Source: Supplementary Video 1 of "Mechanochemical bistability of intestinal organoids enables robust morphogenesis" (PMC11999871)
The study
The authors combine a physical model with live imaging of mouse small-intestinal organoids grown from single cells in Matrigel. An organoid is a closed, one-cell-thick epithelium around a fluid-filled lumen, with crypt regions (containing stem cells) and villus regions. They ask how cytoskeletal tension and lumen volume together affect tissue shape.

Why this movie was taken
It is the reference recording of normal development, for comparison with organoids whose lumen is inflated with a drug. The organoid expresses LifeAct-GFP, which labels filamentous actin. The display appears to be a false-colour intensity scale (dark blue/purple low, through orange to yellow/white high). Left panel: single plane through the middle of the organoid. Right panel: maximum z projection of the same organoid. Live light-sheet microscopy, starting at day 3 of culture, one stack every 20 min. The printed clock runs from 00:00 to 21:40 hr, although the caption gives 16 h 30 min. Scale bar 50 µm.

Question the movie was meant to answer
During unperturbed development from day 3, what happens to the organoid's overall shape, its lumen and its actin distribution, and when?

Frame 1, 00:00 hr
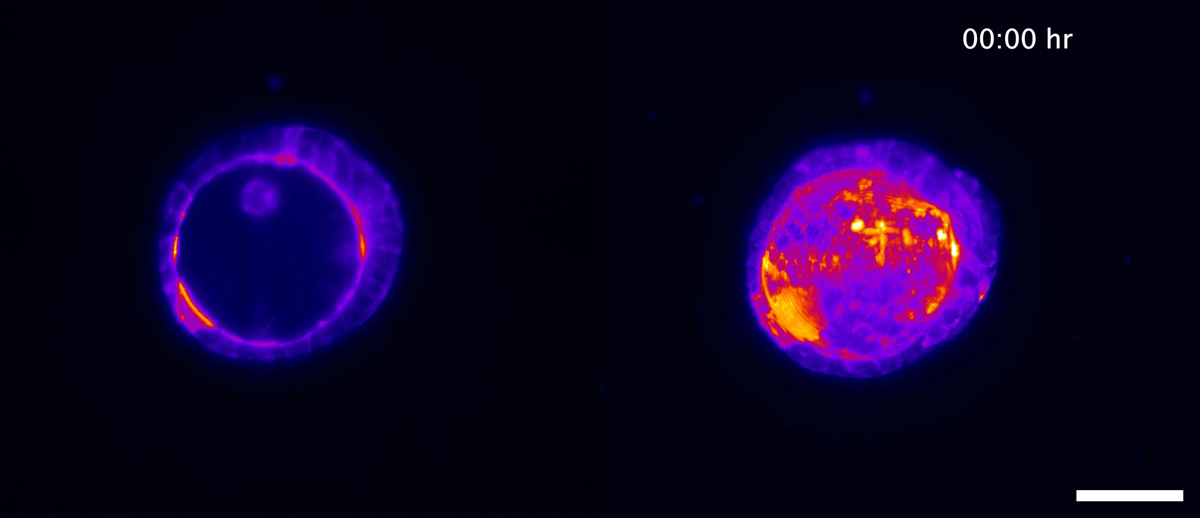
The organoid is a closed, single-layered gut epithelium, with apical cell faces turned toward a fluid-filled lumen and basal faces against Matrigel. Ion transport drives water into or out of the lumen, so the fluid can stretch the sheet or let it relax, while actomyosin in each cell's cortex sets how strongly its apical, lateral and basal faces contract. In other work on these organoids, differences in tension between crypt and villus cells, together with lumen shrinkage as enterocytes absorb fluid, bend the crypts outward. This recording follows that balance without a drug; LifeAct reports where F-actin is, not tension itself.

At this point the organoid is still a cyst about 110 µm across, with one round lumen filling most of it and no buds, as expected if fluid pressure holds the wall taut. The epithelium is already uneven: cells along one flank are tall and columnar, while those opposite are much flatter. The tall region may be a future crypt, but no fate marker confirms this. F-actin lines the apical surface, with faint lateral and basal cortices. Its brightest apical patches sit over a few cells, perhaps from denser brush border or higher reporter expression. The rounded body in the lumen is probably a shed cell.

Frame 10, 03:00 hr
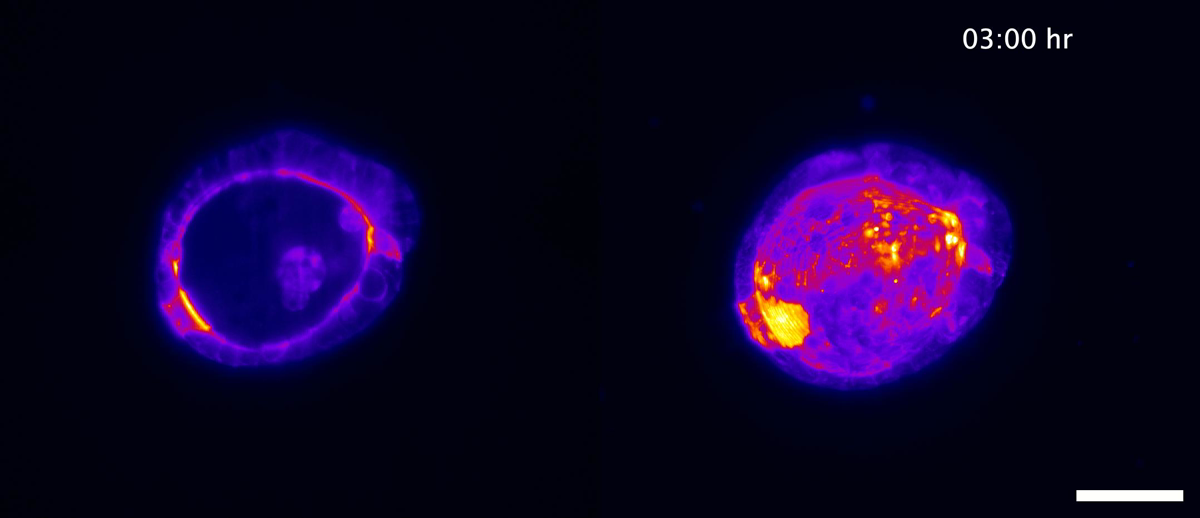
The organoid begins to break its spherical symmetry before it has lost much lumen fluid. The tall flank thickens and pushes outward into a blunt corner, mostly after about 02:00, while the lumen goes from round to slightly oval with its midplane area nearly unchanged. Early bulging here therefore seems to come from cells elongating and crowding within the wall rather than from deflation, although one plane cannot measure volume.

Over the tall cells, apical F-actin becomes brighter and more continuous, and that stretch of the apical surface flattens. This is consistent with rising apical actomyosin contractility in a future crypt, but myosin and tension are not shown. The actin-rich cell or cells on the opposite flank also brighten apically, so actin enrichment alone does not mark the bulge.

By 03:00 a rounded cell outline sits in the wall beside an actin-rich wedge at the corner, possibly a dividing or secretory cell. The lobed body in the lumen is probably a clump of shed cells.

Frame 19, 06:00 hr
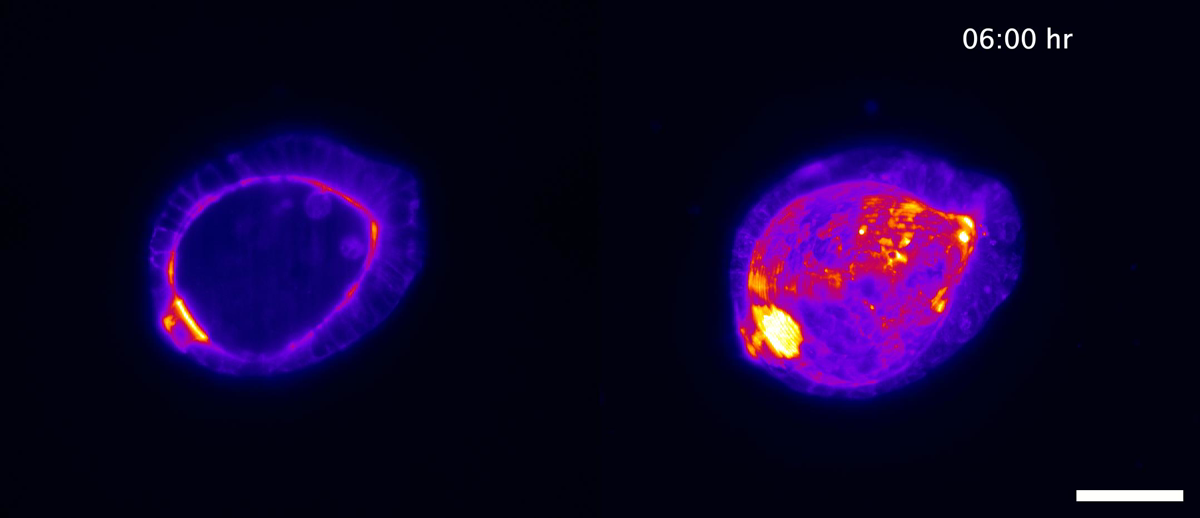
The organoid is turning its blunt corner into a broader bud-like region while it is still expanding rather than deflating. Since 00:00 its projected outline has grown by about a fifth and lengthened from about 125 to 150 µm, and the projected lumen is at least as wide as before. Cells just beyond the corner, thin-walled at 03:00, become tall and columnar by about 04:00, so the thick domain now wraps around that end. By 06:00 the projection shows a shallow shoulder beside the bulge, while the midplane lumen keeps about its starting area but narrows toward it. This supports growth and shape change within the wall, with the lumen filled enough to keep the rest rounded.

Apical F-actin persists over the bulge and concentrates at the lumen's tip, consistent with local apical contraction, although brush-border actin could contribute. The actin-rich opposite cell or cells also brighten, yet no bulge forms there.

The rounded cell seen at 03:00 is gone from this plane by 03:20, and others appear briefly elsewhere, favouring division over a secretory cell. An actin-rich apical body at 05:20 is followed by a rounded luminal body nearby at 06:00, possibly an extruded cell.

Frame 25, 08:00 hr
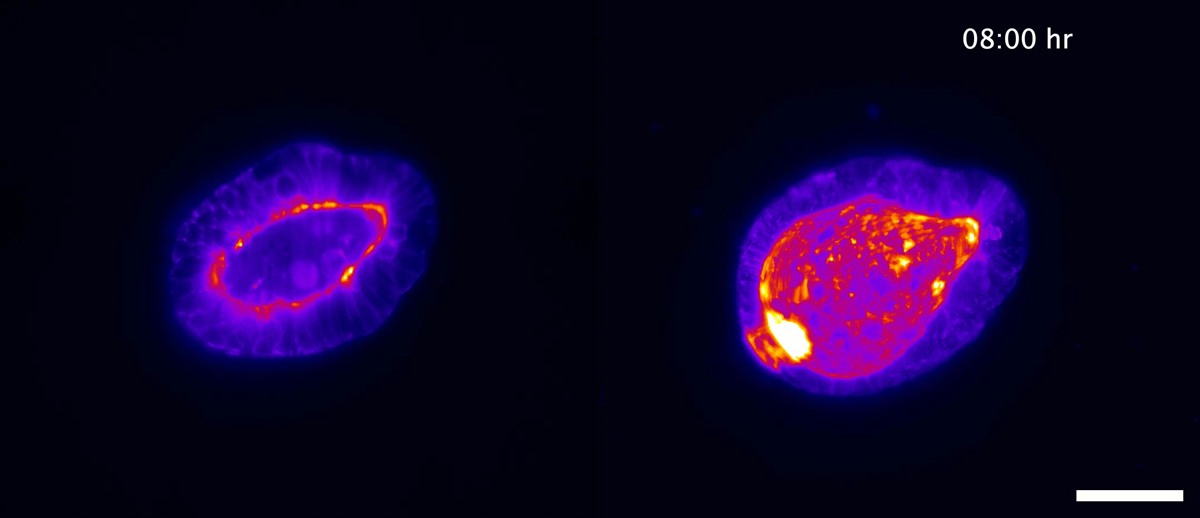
The organoid has begun to lose lumen fluid, from about 07:00, but much less than the single plane suggests. There the lumen shrinks to a narrow oval, with the sharpest step after 07:40. The actin-rich cell or cells also leave that plane after 07:00 yet stay bright in the projection, so the section has probably moved off the equator and cuts the wall obliquely, exaggerating its thickness. In the projection the lumen narrows across the body by roughly a tenth, and the outer outline by about half as much. That fits a slightly relaxed sheet whose cells become taller, as expected when fluid pressure falls; stronger apical contraction could do the same. The luminal fluid also becomes more fluorescent as the lumen shrinks, perhaps because LifeAct-GFP released by shed cells is being concentrated, although out-of-focus light from the nearer walls could add to it.

Apical F-actin rises across much of the lumen surface by 08:00, not only over the bulge, perhaps because the same cortex and brush border are packed into less apical area. The lumen tapers further into the bulge, which remains blunt, with a shallow basal dip beside it. Rounded bodies in the lumen are probably shed cells.

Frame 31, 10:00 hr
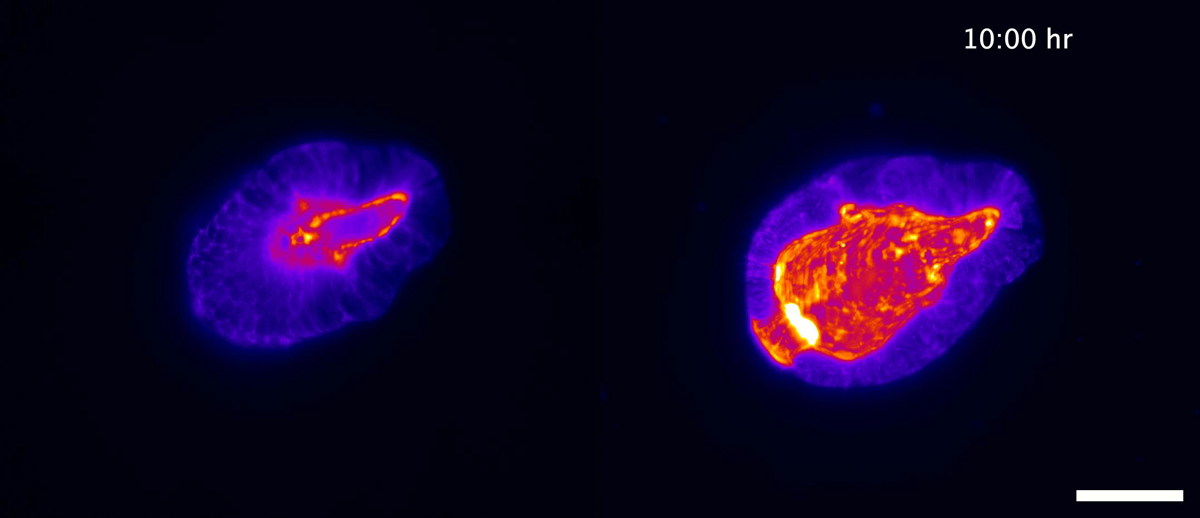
The organoid is now losing lumen fluid more convincingly: even in the projection, the apical outline draws inward along both sides and the wall thickens, while the outer outline changes little. A less stretched sheet would allow its cells to become taller, though apical contraction could also help expel or displace fluid. The midplane still overstates the loss, because the diffuse actin away from the bulge is probably the lumen's apical surface grazed by the section.

The shrinkage is uneven. The lumen keeps a narrow, actin-lined extension into the bulge, which pushes slightly farther out, so the blunt bud is becoming more crypt-like, without a clear neck yet. At 08:40 an actin-rich spike about 15 µm long enters the wall on one flank; in the projection it has almost gone by 09:00, so it was probably a brief event in one or two cells. A separate short apical notch forms roughly 15 µm farther from the bulge from about 09:00 and persists; it may be apical folding as the surface area falls, or a small secondary pocket.

Signal along the lumen becomes brighter and more continuous across the projection. Its apical rim is sharper in the section, consistent with compaction of the apical surface or new actin assembly, but the lumen interior has also brightened well above its 08:00 level, so fluorescent luminal contents probably contribute.

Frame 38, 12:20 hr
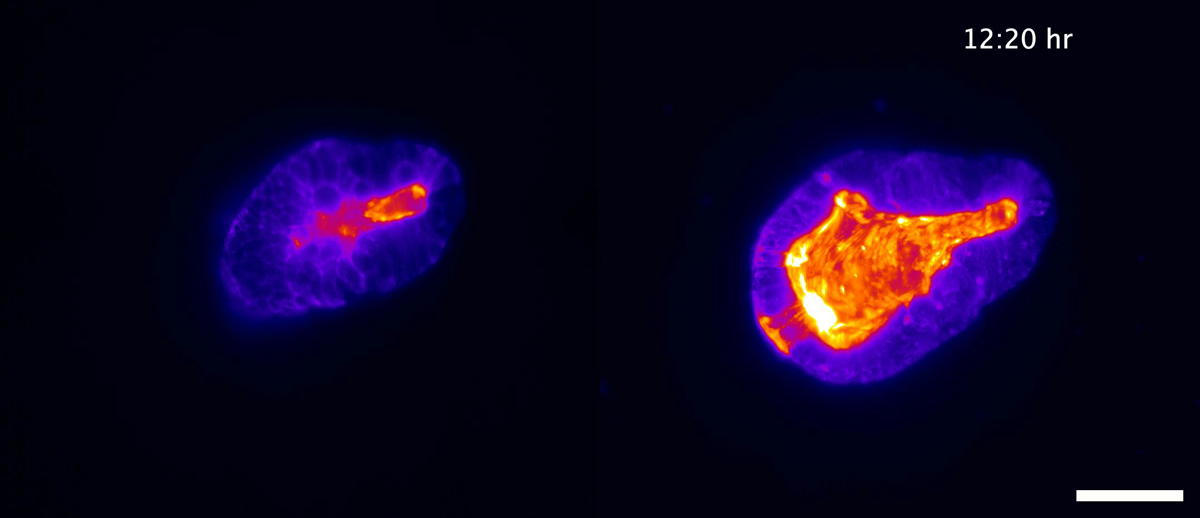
The organoid keeps losing lumen fluid while its cells elongate inward. In the projection the lumen contracts by about 15% but the basal outline hardly shrinks, so tissue is filling the space that fluid leaves. The actin-rich cell or cells opposite the bulge show this directly: their apical end draws inward and the stretch spanning the wall lengthens. Bright at basal as well as apical ends, they more likely express extra reporter than carry a special apical contractile array.

Inside the bulge, the tapered extension becomes a narrow, blunt-ended tube lined by bright apical F-actin, and the tip advances by only a few micrometres. The lumen is therefore crypt-like before the basal outline has a neck. The small flank notch lengthens into a thin pocket around 10:40, then its mouth widens at 11:40 and it becomes a persistent angular corner with a rounded end, perhaps a second pocket or a fold.

Rounded cells beside the apical surface, most numerous at 11:40, are probably mitotic, since dividing cells in intestinal organoids round up in the apical half of the wall (PMC5702049), though the shifting section prevents following individuals.

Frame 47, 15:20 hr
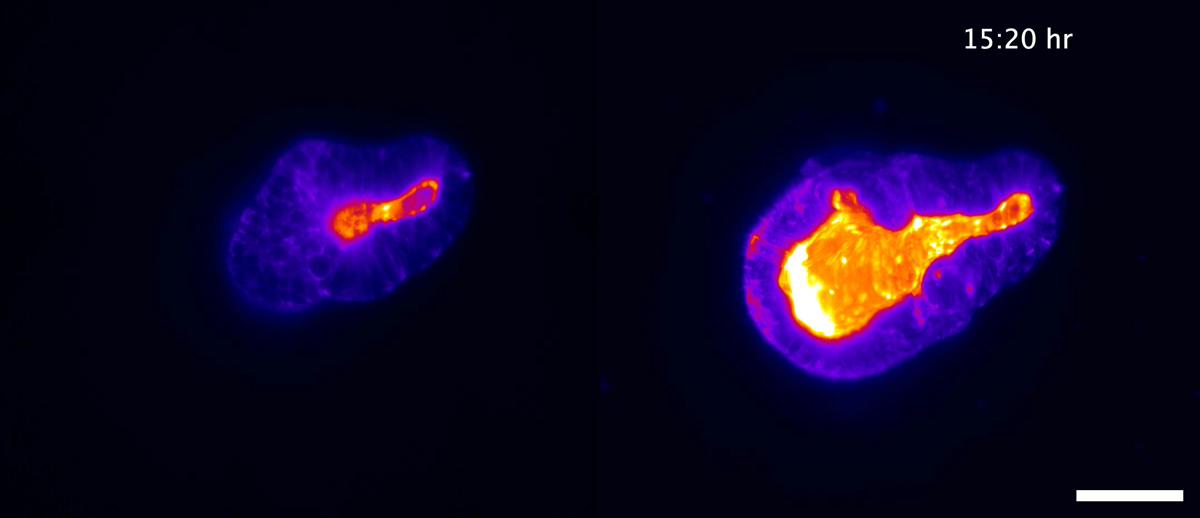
The organoid is starting to separate bud from body, and this time the basal surface bends too. From about 14:00 the shallow dip beside the bulge deepens in the midplane, and by 15:20 a smaller one appears on the opposite flank, hinting at a neck. Around the bulge's tube, cells fan outward from narrow apices, consistent with apical constriction, though contraction at the basal neck could also help. The actin-lined tip advances about 7 µm, while the main chamber shrinks by another 10-15% and then levels off from about 14:40. Reshaping now outpaces fluid loss.

Opposite the bulge, the actin-rich stretch spanning the wall, about 20 µm wide, vanishes between 13:00 and 13:20, basal plate included. At 13:20 the bright apical signal pokes outward almost to the basal outline; by 13:40 the wall behind it is back to full thickness and the signal forms a smooth apical crescent. Those cells probably lost their basal attachment and retracted toward the lumen, with neighbours closing the gap, as in extrusion; whether they left the wall is not resolved.

The lumen signal also looks smoother and brighter in the projection from about 14:40. In the section the bud's lumen is now itself fluorescent inside its bright rim, so luminal contents may explain this as well as apical compaction or assembly.

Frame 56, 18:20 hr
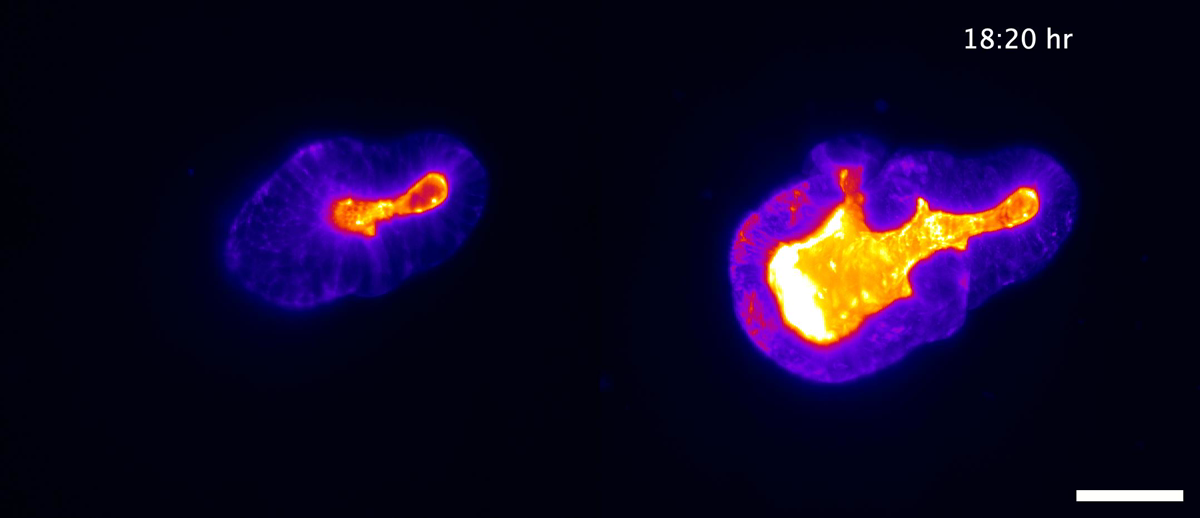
The organoid is now folding its bud off from the body and starting a second one, with little further loss of lumen fluid. The main chamber is nearly as large in the projection, yet the organoid lengthens by about 10 µm, so bending and growth now dominate over deflation. From about 16:20 a basal step sharpens at the bud-body junction, while tall cells above it dome into the lumen between pointed apical corners. Another corner appears opposite by 18:00. Such alternating domes and creases could reflect basal contraction at the neck plus cell crowding; myosin would be needed to tell.

The flank pocket settles the earlier doubt: its tube extends roughly 10 µm outward, and from about 16:00-17:00 a small basal bulge rises over it between two creases, favouring a second nascent crypt over a passive fold.

Opposite the bud, F-actin patches brighten basally behind the persistent apical crescent. They start along the rim beside the stretch vacated at 13:20 and reach it only by about 18:20, so they could belong to neighbouring cells and do not show whether the retracted cells stayed in the wall.

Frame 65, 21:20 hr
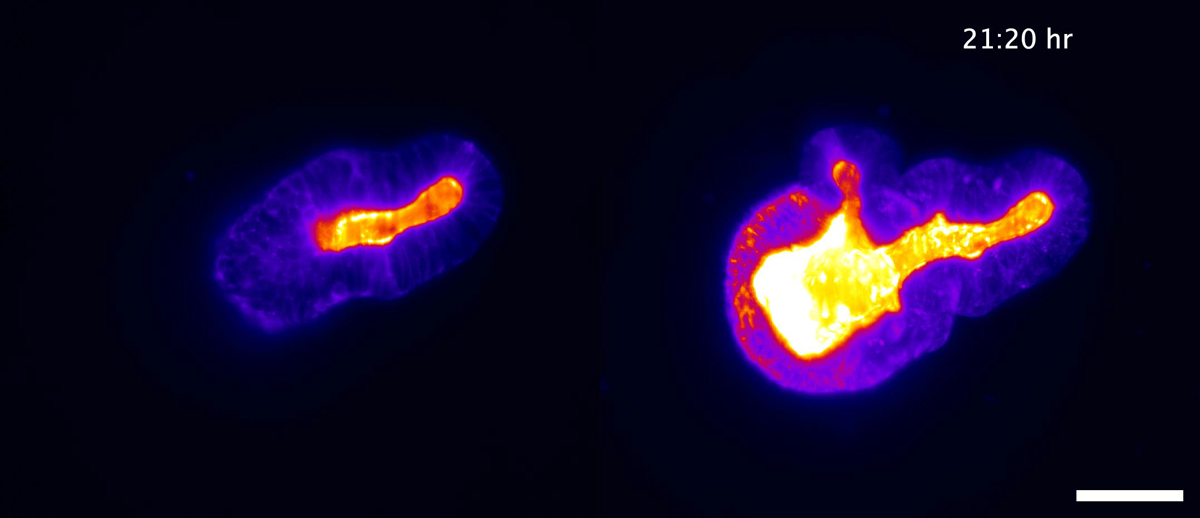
The organoid now resolves into a body with two crypt-like buds, mainly by growing and reshaping around its remaining lumen; its projected outline gains about a tenth. The second bud grows from a small swelling into a rounded lobe about 45 µm wide, and its lumen becomes a narrow stalk with a swollen tip. That strengthens the nascent-crypt reading, though stem or Paneth cell identity remains untested.

The first bud advances only about 5 µm, but its mouth narrows as tall cells push in from both sides, halving lumen width just beyond the main chamber from about 36 to 18 µm. The chamber itself does not shrink, so local narrowing need not mean net fluid loss. Rounded cells recur beside the apical surface between 19:20 and 20:40, probably dividing and adding to crowding.

The brightest lumen signal spreads across the chamber, but this is not purely apical F-actin: in the section the first bud's lumen becomes nearly as bright as its lining, probably from LifeAct-GFP released by shed cells. Opposite the bud, basal patches form a more continuous rim and the wall brightens by about a third while the bud's wall does not, so that change is regional. In other organoid work, basal actomyosin tension in villus cells helps push crypts outward; the rim fits that, but high reporter expression could also explain it.

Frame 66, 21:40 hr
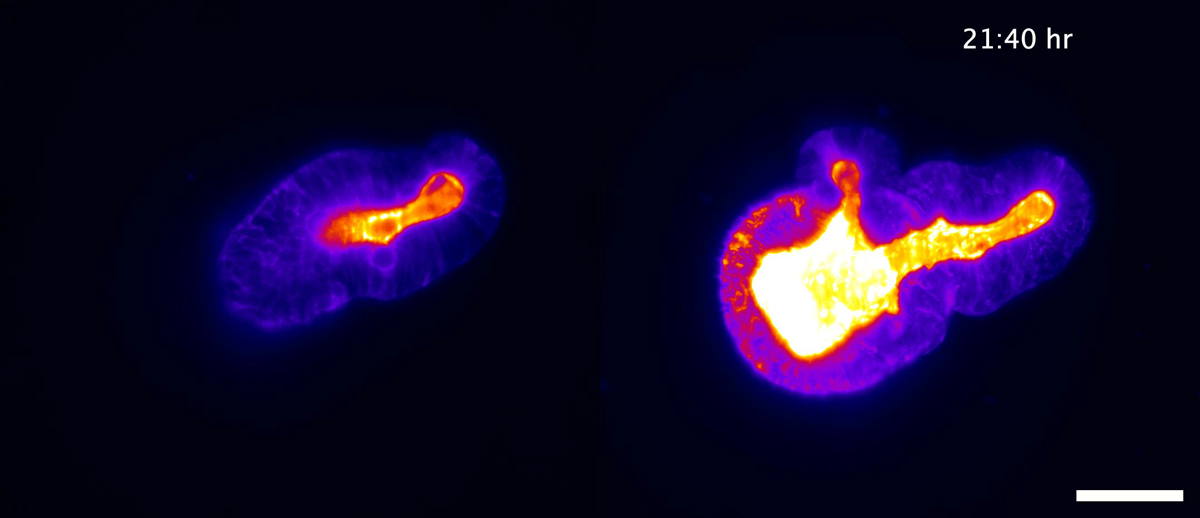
The organoid holds its two-bud shape over these last 20 minutes, and bud lengths and the main chamber barely change, so the folded form does not depend on rapid fluid loss at this point. In the section, a rounded cell outline appears against the apical surface where the first bud joins the body. It is probably a mitotic cell, and the basal notch near it looks sharper, though a small shift of the section could contribute.

Opposite the first bud, the lumen signal brightens again and the basal patches slightly, while the basal outline there moves out by only 2-3 µm. The saturated lumen signal mixes apical F-actin with fluorescent contents and cannot be quantified; the slight basal rise continues the earlier regional trend and could be reporter level, actin assembly or contractile actin.

Over the whole recording, growth, wall thickening and bulging came first, clear lumen shrinkage ran from about 07:00 to 14:40, and basal folding followed from about 14:00 with a second bud from about 16:00-17:00. Fluid loss thus probably permits folding, while local cell-shape change positions it.

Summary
The organoid is a sealed gut epithelium whose shape reflects lumen pressure, actomyosin tension, growth and cell packing. At 00:00 it is a cyst about 110 µm across, with a large round lumen and one flank of taller cells. Up to about 06:00 its outline grows by about a fifth while those cells thicken and bulge outward and the lumen does not shrink, so symmetry breaks before deflation. From about 07:00 to 14:40 the lumen shrinks in the projection and cells elongate into the space. By 12:20 a narrow, actin-lined lumen extends into the first bud, though the basal surface has no clear neck. Basal dips deepen from about 14:00. A second bud rises over a flank pocket from about 16:00-17:00 and is a lobe by 21:20. The final organoid is roughly 180 µm long, with two buds on a rounded body. Fluid loss probably permits folding, while local cell-shape changes, perhaps driven by actomyosin, position it. Companion recordings fit this: an organoid that stays distended from the bulged stage keeps only a blunt bulge, whereas an already budded one keeps its buds when its lumen swells.

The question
The movie answers this partly. Overall shape is clear: a cyst (00:00) becomes blunt-cornered (06:00), tapers around a tubular lumen (12:20), then gains a neck and second bud (18:20, 21:40). The projected lumen shrinks from about 07:00 until about 14:40, and the main chamber then stays about the same size; volume is not measured, and the section leaves the equator after about 07:00. F-actin starts as patchy apical signal, sharpens along the apical surface as the lumen shrinks, and brightens basally opposite the first bud by 18:20-21:40, but not in the bud's wall. The large late rise inside the lumen outline is not all F-actin: the lumen itself becomes fluorescent, in the section almost as bright as its lining by 21:00, probably from shed cells and fluid concentration. In the companion recording of a swelling budded organoid, this interior signal fades within about 15 min, as dilution would do. Tension and cell fate are not shown.

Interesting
1. The second bud's apical pocket, first seen around 09:00, precedes its basal bulge by about seven to eight hours. A brighter actin spike nearby at 08:40 was a separate, brief event. Apical folding may mark crypt sites early. Confidence is moderate, because one organoid shows it. Lgr5 and lysozyme reporters, followed in many organoids, would test whether pockets predict crypts.

2. An actin-rich stretch spanning the wall opposite the first bud vanishes between 13:00 and 13:20, its apical end briefly pokes outward, and the wall is whole again by 13:40; basal patches then spread around that end. This could be retraction or extrusion of a few cells, followed by villus-like basal actin or rising reporter expression. Confidence in the events is high, in their cause low. Faster imaging with a membrane reporter, plus phalloidin, myosin and Aldolase B staining, would separate these.

3. The first bud's lumen becomes tubular before its basal neck forms, and later its mouth halves in width between tall, inward-pushing cells while rounded, probably mitotic, cells recur nearby. Apical constriction may act first, then basal contraction or crowding. Confidence in the order is moderate, in the mechanism low. Separate apical and basal laser cuts, myosin imaging and a brief division block would test it.

